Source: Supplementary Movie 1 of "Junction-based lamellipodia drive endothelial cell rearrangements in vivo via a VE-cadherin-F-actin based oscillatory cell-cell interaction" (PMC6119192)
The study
The authors film endothelial cell junctions in living zebrafish embryos while the dorsal longitudinal anastomotic vessel (DLAV) forms by joining of neighbouring sprouts. They ask how endothelial cells move relative to each other while staying attached.

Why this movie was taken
It is part of the basic description of junctions during DLAV formation, in an anaesthetised, untreated embryo mounted in agarose. The transgenic line, Tg(BAC(cdh5:cdh5-ts)), expresses full-length VE-cadherin fused to Venus, which marks endothelial cell-cell junctions. Single panel, confocal projection, inverted contrast: dark means more VE-cadherin-Venus. Arrows mark edges of junctions. One stack every 10 min; the printed clock runs 00:00 to 04:50 (read as h:min), starting at about 29 h post fertilization (the legend of the matching figure says around 28). The bar's length is not stated for the movie; the matching figure's bars are 10 µm.

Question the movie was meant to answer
Do the shape, extent and arrangement of the VE-cadherin-labelled junctions change during DLAV formation, and if so, where and when?

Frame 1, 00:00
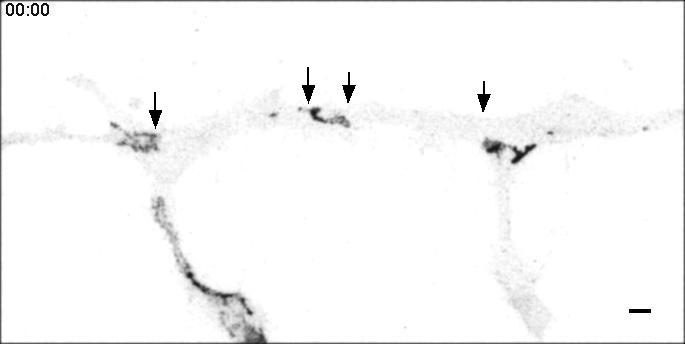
Intersegmental sprouts in this embryo have climbed to the dorsal side of the trunk, and their leading endothelial cells are joining end to end to build the DLAV. VE-cadherin binds VE-cadherin on the neighbouring cell and couples to actin through catenins, so it holds cells together while also passing force between them. Other work on zebrafish anastomosis shows that a first contact typically begins as a spot and opens into a ring around the shared contact surface; as the cells slide over each other, the rings lengthen and meet, helping turn a chain of cells into a multicellular tube. The movie tests whether junctions remodel in this way, and where.

The cells have already bridged the gap between the two sprouts: weak VE-cadherin-Venus fills continuous cell bodies along the DLAV path, while strong signal is confined to three short, separate contacts. The contact above the left sprout already has two roughly parallel borders, suggesting an opened ring; the middle one is small and irregular, and the right one is dense and compact. Isolated puncta nearby may be tiny contacts or vesicles. The left stalk carries long junctions, so cells overlap along it, whereas the right stalk shows almost none, probably because a single cell spans that stretch.

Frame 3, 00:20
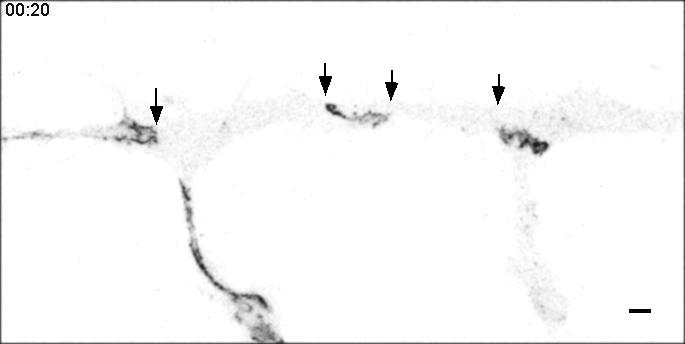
The endothelial cells have begun to extend their overlap along the vessel axis, most clearly at the middle contact. Its marked edges are about 1.6 times farther apart than at the start, with nearly all the gain in the first ten minutes. The stalks also drift rightward; measured against them, the left edge of this contact barely moves while its right edge advances, narrowing the gap to the right-hand contact. The VE-cadherin there now forms a dense left end and a looser, looped right part, suggesting that the contact is opening as it spreads.

Elongation without loss of attachment fits cells sliding over each other, with new adhesions assembling at an advancing edge. Actin-driven protrusion there is a likely motor, but pulling along the vessel could also stretch the contact.

Remodelling is local: the right contact loosens into small loops without lengthening, while the left stalk's junction extends dorsally, so cells there may be climbing toward the DLAV.

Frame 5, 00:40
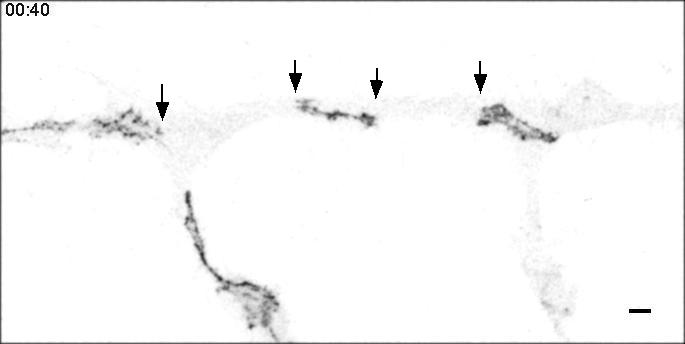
The cells at the right-hand sprout now extend their overlap toward the middle contact. Their junction lengthens about 1.6-fold, almost entirely in the first ten minutes, then keeps its length while broadening into a mesh at its leading end and two roughly parallel borders behind. Relative to the stalk, its far end stays put while the near end advances, so growth is one-sided. An actin-rich protrusion probably leads, with VE-cadherin adhesions consolidating around the new contact surface afterwards.

The middle contact lengthens more slowly, by about a fifth, but both edges shift toward the left sprout, the leading one faster. Its earlier rightward advance was therefore not a fixed direction: this junction can travel as well as grow, although pulling by neighbouring cells could also shift it. Its opening narrows again, so it is not yet a stable ring.

The left stalk's junction splits into two strands but recedes slightly, which weakens my suggestion that cells there are climbing.

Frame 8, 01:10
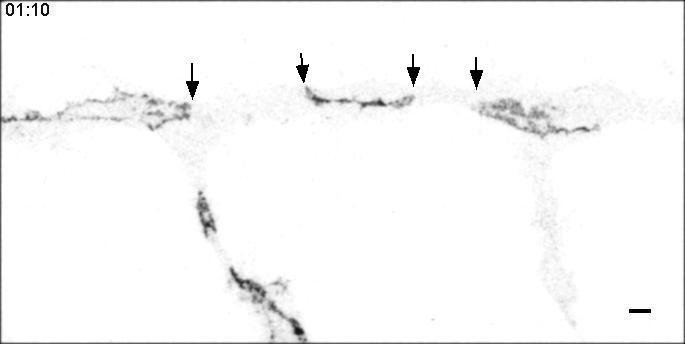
The endothelial cells now widen and lengthen their overlaps together, so separate contacts are approaching one another. Above the left sprout, VE-cadherin resolves into a long ring with separated upper and lower borders, whose patchy leading end moves toward the stalk and then slows. This supports an opened ring around a shared contact surface, though VE-cadherin alone cannot show a lumen.

The middle junction first shortens slightly, then ends about 1.4 times longer, almost entirely by advancing toward the right-hand contact. The right-hand contact also shortens first, then lengthens about 1.5-fold at both ends, sending a thin strand past its stalk. Its growth is therefore no longer one-sided, and the gap between these contacts shrinks by about 40%. Pulsed protrusion and adhesion probably drive this, with vessel tension an alternative.

The left stalk's long junction separates into a short, meshed island and a lower junction, yet weak signal still bridges them. Cells there have probably rearranged so that one cell spans the gap, although local VE-cadherin loss is possible.

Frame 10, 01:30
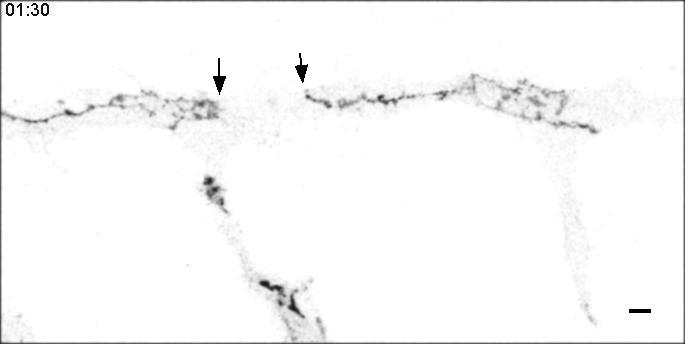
The endothelial cells join their middle and right-hand contacts into one continuous junction, so the stretch between them no longer appears to be spanned by a single cell. A thin VE-cadherin line closes that gap within ten minutes and persists, arguing against a chance overlap in projection. Meeting of advancing cell edges probably drives this. The right-hand part then opens into a meshed ring with separated borders, while the bridge stays a single strand, perhaps a narrow overlap.

The remaining gap toward the left sprout shrinks by about a quarter. The stalks drift rightward; measured against the nearby left stalk, the left ring's leading end and the middle junction's facing edge each move inward by about the same amount, so cells on both sides enlarge their overlaps. Behind its front, the left ring's borders collapse into one strand, through narrowing or rotation.

In the left stalk, the island compacts and shifts dorsally, roughly doubling its distance from the lower junction. Continuous weak signal between them strengthens the idea that one cell spans that stretch.

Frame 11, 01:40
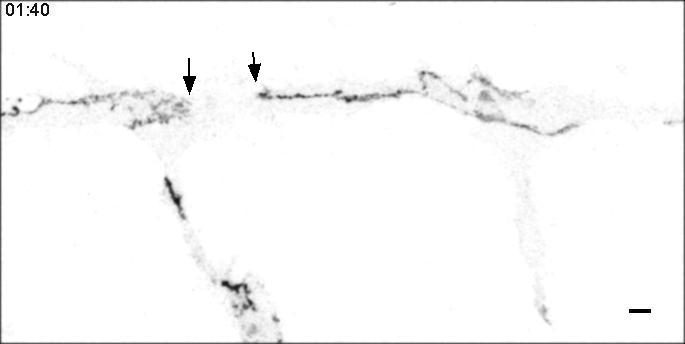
The endothelial cells on both sides of the last gap advance again, bringing their contacts about a fifth closer in ten minutes. Both stalks shift left together, so the whole embryo or field moved; measured against them, the left ring's leading end and the middle junction's facing edge each move inward, so the approach stays shared. The space between still carries only weak, diffuse VE-cadherin, so no junction bridges it yet.

The joined junction lengthens by about a tenth, partly because its far end extends past the right stalk. In its ringed part, the mesh gives way to cleaner, separated borders, with a break along the upper one. Clustered adhesions are probably consolidating into cell borders, although rotation could look similar. The left ring's lower border also becomes more continuous.

In the left stalk, the island narrows from a clumpy patch into a streak of nearly the same length, through compaction or an edge-on view. Its distance from the lower junction holds, so its dorsal shift has paused.

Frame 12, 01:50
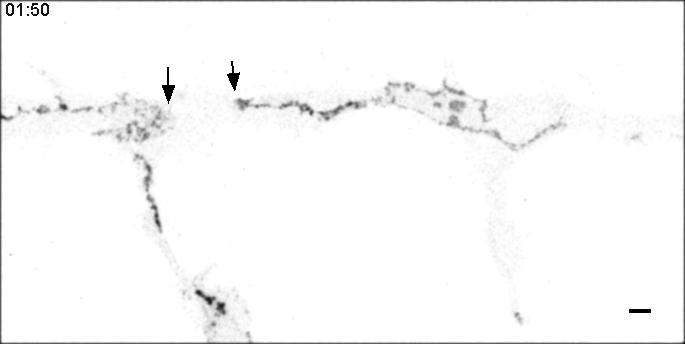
The cells in the left stalk now extend their overlap dorsally: the short VE-cadherin island lengthens about 1.7-fold in ten minutes. Corrected for the shared drift of both stalks, its lower end barely moves while its upper end advances almost to the ring above. Growth is thus one-sided and toward the DLAV, reviving the idea that a cell edge is climbing there. The line becomes thinner and patchier, as if cadherin is spread over a longer border, with new adhesions probably added at the front. Passive stretching is an alternative.

The last DLAV gap, by contrast, does not shrink, so the shared approach has paused. The left ring's lower border breaks back into a mesh, making its earlier consolidation transient. The middle strand turns wavy, perhaps because tension along it has fallen.

In the right-hand ring, the upper border now bends down to meet the lower one, enclosing the contact at that end despite a remaining break. Spots inside may be internalised VE-cadherin or small contacts.

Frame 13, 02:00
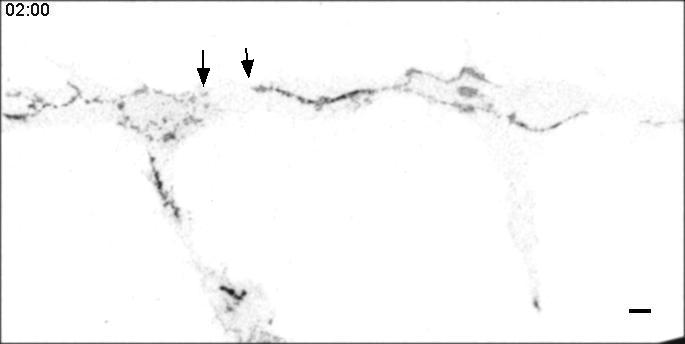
The endothelial cells above the left sprout now drive the closure of the last DLAV gap, which narrows by about a third in ten minutes. Both stalks drift rightward again; measured against them, the left ring's leading end advances while the middle junction's facing edge stays almost still, so the approach has resumed from one side. Weak VE-cadherin spans the gap, but no junction crosses it yet.

The left contact also spreads open: its mesh resolves into patchy upper and lower borders around a paler interior, with scattered patches at the front. Protrusion probably enlarges the contact surface first, with adhesions consolidating around its rim later, although rotation could contribute. The middle strand straightens at nearly constant overall junction length, so tension along it may have returned.

The left stalk's island shortens by about a seventh as its upper end recedes, so its dorsal extension was not sustained. In the right-hand ring, the closed end reopens, making that enclosure transient, while the two inner spots persist.

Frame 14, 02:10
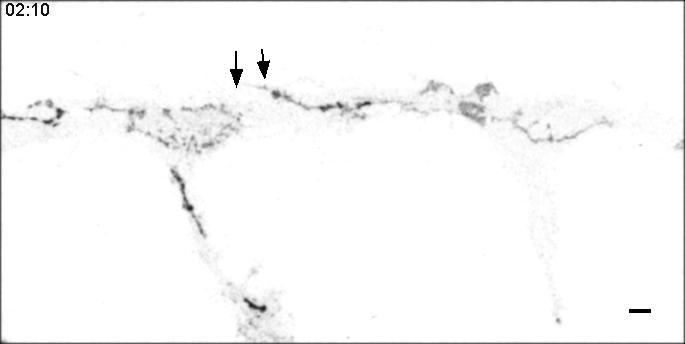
The endothelial cells now narrow the last DLAV gap from both sides, by about a third between the marked edges. Measured against the shared drift of the stalks, the left ring's leading end advances again. The middle junction's dense end holds its place but sends a thin, faint VE-cadherin strand well beyond it. The strand reaches roughly level with the ring's front but lies dorsal to it, so the contacts have not joined. It may mark a slender protrusion or a new narrow overlap, with adhesions not yet dense along it.

The left ring's upper and lower borders now converge at a rounded front, so its scattered patches have probably consolidated around the rim, as I suggested. The contact grows longer as well as wider.

In the right-hand ring, the upper border loses continuity between its two patches, and the inner spots give way to one larger patch, perhaps through cadherin clustering or rotation. The left stalk's island thins into a cleaner line, but its ends barely move, so its cells are refining this overlap more than climbing.

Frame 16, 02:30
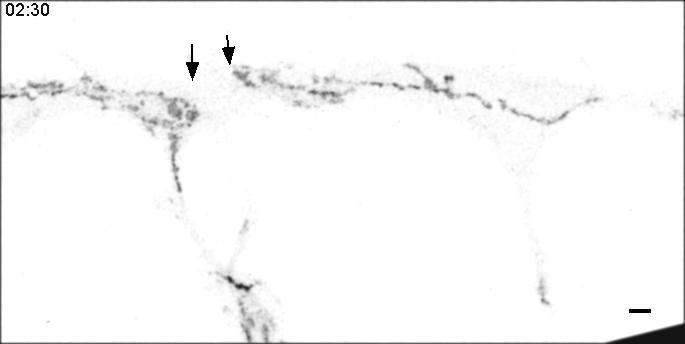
The endothelial cells in the left stalk now bring their junction up to the DLAV. Relative to the deeper junction below it, the VE-cadherin island rises and meets the ring above within ten minutes. Its lower end follows dorsally, so cells are climbing after all, contrary to my last note, and the stretch below probably remains a single cell.

The last DLAV gap stays open because its two edges move in opposite directions. Measured against the stalks, the middle junction's dense end advances into the space its thin strand had occupied, first as two clusters, then as a mesh. This fits protrusion preceding adhesion. The left ring's front recedes as the ring shortens and narrows, its cadherin gathering into small loops, perhaps through tension or rotation.

The joined junction also starts to open elsewhere. A patch of VE-cadherin puncta spreads ventrally beneath its middle stretch, so the single strand there is probably widening into a broader overlap. Over the right stalk, a partial loop forms by 02:20 and is a single line again at 02:30, while the older right-hand mesh resolves into one nearly continuous junction with a short upper branch. Beside the lower left junction, a faint VE-cadherin-bearing process extends dorsally, mostly in the first ten minutes, possibly a side protrusion.

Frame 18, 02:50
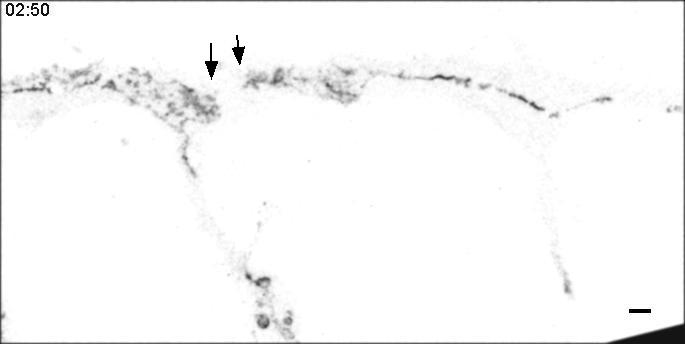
The endothelial cells on both sides narrow the last DLAV gap by about a third, almost all in the first ten minutes. Measured against the stalks, the left ring's front and the middle junction's dense end each move inward then; afterwards both stall, and the middle end slips back slightly. Weak VE-cadherin still spans the gap without a junction.

The left contact instead broadens. Its small loops first open into wider borders, then VE-cadherin scatters as puncta across the whole face. The cells are probably enlarging their overlap faster than adhesions consolidate at its rim, though internalisation or a face-on view could look similar. The mesh beneath the middle stretch also persists and changes shape, so that overlap stays wide.

Farther right, the upper branch disappears into a single line, while the strand beyond the stalk becomes thin and broken, so that overlap is less stable. In the left stalk, the junction reaching the ring thins and its lower end rises further, supporting climbing. The side process fades to a few dots, so it was probably transient. Deeper in this stalk, elongated junctions give way to compact rings, perhaps small remaining contacts or large cadherin-bearing vesicles.

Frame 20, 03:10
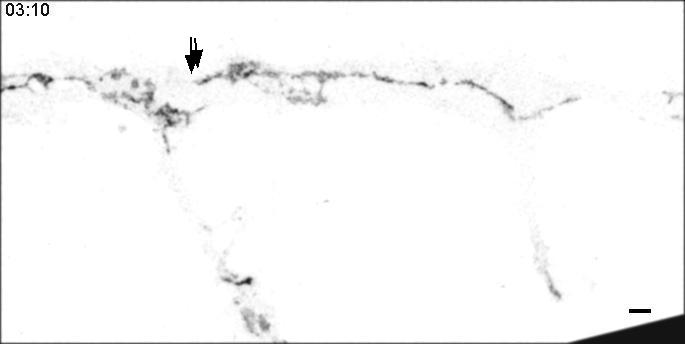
The endothelial cells now bring the last two junctions level along the DLAV without yet joining them. The gap barely narrows at first. Then both sides send out thin VE-cadherin strands whose tips pass each other, the middle junction's dorsally and the left contact's ventrally, with a pale strip between. The middle junction gains most, extending its strand well ahead of its dense cluster even after allowing for stalk drift. Narrow protrusions probably lead here, and the two strands may become opposite borders of one ring, though nothing links them yet.

The left contact's scattered puncta gather into a dense clump above the stalk, supporting adhesion consolidating after spreading. In the middle stretch of the joined junction, the mesh resolves into a second ring: a dorsal line, a ventral border and, by 03:10, a cross-strand closing its far end. This lies well away from the earlier right-hand ring, which has stayed a single line. The strand past the right stalk becomes continuous, so that overlap was more durable than I suggested.

In the left stalk, the upper junction roughly halves in length as its lower end rises, extending the stretch probably spanned by one cell. The deeper compact rings lose their outline, so they were not stable contacts.

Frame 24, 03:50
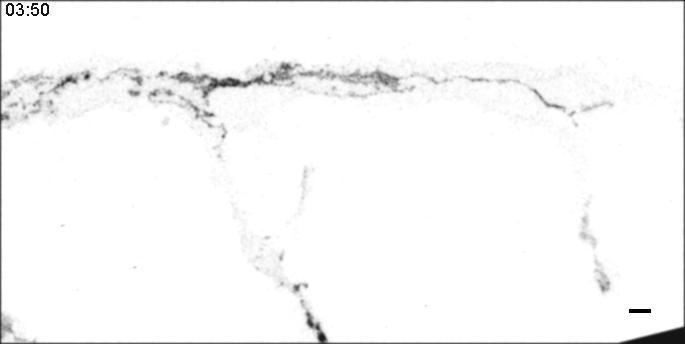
The endothelial cells close the last DLAV gap: by 03:50 a dense, continuous VE-cadherin line joins the middle junction to the left ring's dorsal border. The left contact's ventral strand first thickens into a loop, then withdraws, so I was wrong that the two passing strands might form one ring. Instead, the left ring rebuilds its dorsal border level with the middle junction and closes its front with a transverse band. Measured against the stalks, the middle edge makes most of the approach just before they join. Cadherin concentrates at the meeting point, probably through new adhesion and clustering, while the transverse band shrinks to a stub, suggesting that the two contacts are merging.

In the second ring, in the middle stretch, the borders draw out along the vessel to nearly twice their length, consistent with cells sliding into greater overlap. The right stalk changes too: its short deep junction grows dorsally about 2.5-fold in forty minutes, so a second cell edge is probably extending along a stretch that one cell had spanned. The left stalk's side process returns, extends dorsally and gains cadherin toward its tip, so it was not transient; the deeper junction becomes a compact, beaded line.

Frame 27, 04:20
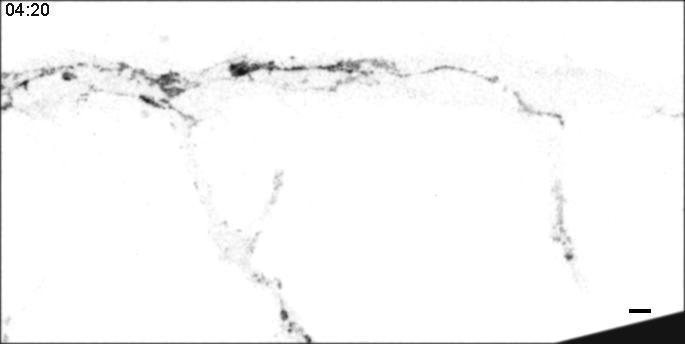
The endothelial cells rapidly redistribute VE-cadherin at the last join. The dense line persists at 04:00, then parts within ten minutes, leaving a pale stretch between the left clump and the middle junction. Measured against the drifting stalks, the left clump roughly holds its place while the middle junction's dense end withdraws, packs into a compact cluster and leads into a straighter dorsal border. A faint strand still reaches ahead of the cluster, and by 04:20 two faint strands fan across the pale stretch to the left clump, so the contact is not simply lost. The two rings may be merging, the dense meeting line giving way to weak dorsal and ventral borders of one wider overlap; in other work, separate DLAV luminal pockets connect this way as cells rearrange (PMC11564304). Recoil under actomyosin tension followed by renewed advance, or local cadherin internalisation, could look similar at ten-minute steps.

The left clump turns into a mesh, and the left ring's ventral border becomes denser. Beyond the right stalk, the strand retracts by 04:20 and the junction now ends at the stalk, with a small break further back. The left stalk's side process persists, while the deeper junction loosens into separate clusters.

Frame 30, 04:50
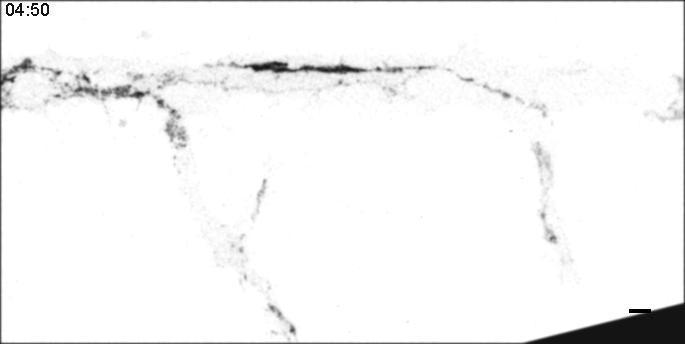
The endothelial cells now span the last DLAV gap with two thin VE-cadherin borders, already separate at 04:30, clearest at 04:40 and patchier by 04:50. The faint strands at 04:20 therefore probably marked a widening overlap, which favours merging of the two rings over a lost contact. Meanwhile the middle junction's dense end withdraws relative to the stalks as its cluster spreads into a long, dense dorsal line, so cadherin is probably being redistributed along the border, with tension or a changed view possible.

Above the left sprout, the mesh becomes a loop, then a punctate patch that moves steadily down into the stalk, reversing the earlier climbing. The overlap there is probably extending ventrally, although some puncta may be internalised cadherin.

In the right stalk, the junction lengthens about 1.3-fold dorsally, more than halving its distance from the DLAV junction. Breaks in the DLAV junction above it are still present at 04:40 and shrink to small gaps by 04:50. The cells end the movie still remodelling: their junctions lengthen, join and retract locally, with no final pattern reached.

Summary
Endothelial cells build the DLAV by enlarging their contacts while VE-cadherin holds them together. At 00:00 weak signal already bridged the sprouts, but strong junctions along the DLAV were limited to three short contacts. Over the next 80 minutes these contacts lengthened in bursts, sometimes from one end, and some opened into meshes or rings. The middle and right contacts joined by 01:20. From about 02:10 a second ring opened in the middle stretch and later drew out along the vessel. The left gap narrowed from both sides, with pauses, until thin strands passed each other at 03:10. A dense line joined them by 03:50 and parted by 04:10; two weaker borders replaced it from 04:20–04:30, still patchy at 04:50.

In the left stalk the long junction divided; one part rose to the DLAV by 02:30, then patchy cadherin spread back down. The right stalk gained a junction that extended dorsally, mainly after 03:10. Probably actin-driven protrusion extends each overlap, cadherin then consolidates its rim, and tension sometimes reverses the gain. Actin and tension were not observed.

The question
Yes: junction shape, extent and arrangement all change. Along the DLAV, short contacts (00:00) become longer lines and ringed junctions; one gap is joined by 01:20, and the last goes from separate ends to a dense line (03:50) to two thin borders (04:30). As overlaps extend, stretches apparently spanned by one cell become stretches where cells are paired, as expected for a multicellular tube. Rings form, collapse and reopen rather than maturing steadily; in other wild-type DLAVs, immature rings also collapse and contractions straighten junctions (PMC11564304). Stalk junctions divide or extend on their own schedule.

The movie answers whether, where and when clearly, for this one embryo. It answers only partly how cells move relative to each other: individual cells, actin and lumen are unmarked, and rotation can mimic ring changes in a projection. Ten-minute steps also miss fast events; in the study's one-minute control film, a VE-cadherin patch advances within about four minutes.

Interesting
First, a dense junction parted within ten minutes (04:00–04:10), yet two weak borders then crossed the same stretch. Two rings may be merging into one, or the join may have recoiled and reformed. I am confident of the sequence, less of its cause. Faster imaging with an apical marker and an actin or tension reporter, and mild myosin inhibition, would separate these.

Second, the stalks changed differently: the left lost its long junction, while the right, almost junction-free at 00:00, gained a small deep spot by 01:30 and a long dorsal junction by 04:50. Elsewhere, wild-type stalk junctions elongate to make multicellular tubes, whereas in *rasip1* mutants a stalk cell can detach and move up, leaving one cell spanning the stalk (PMC8380458). The left stalk looks similar for a time in this untreated embryo, so such steps may occur normally. I am fairly confident of the pattern, less of its meaning. Mosaic labelling of single cells with a lumen dye would show cell overlap.

Third, a side process on the left stalk carried cadherin toward its tip without an obvious partner (04:50). It may be an exploratory protrusion, or contact a weakly labelled cell; confidence is low. Membrane and actin labels with a junction marker such as ZO-1 would distinguish these.

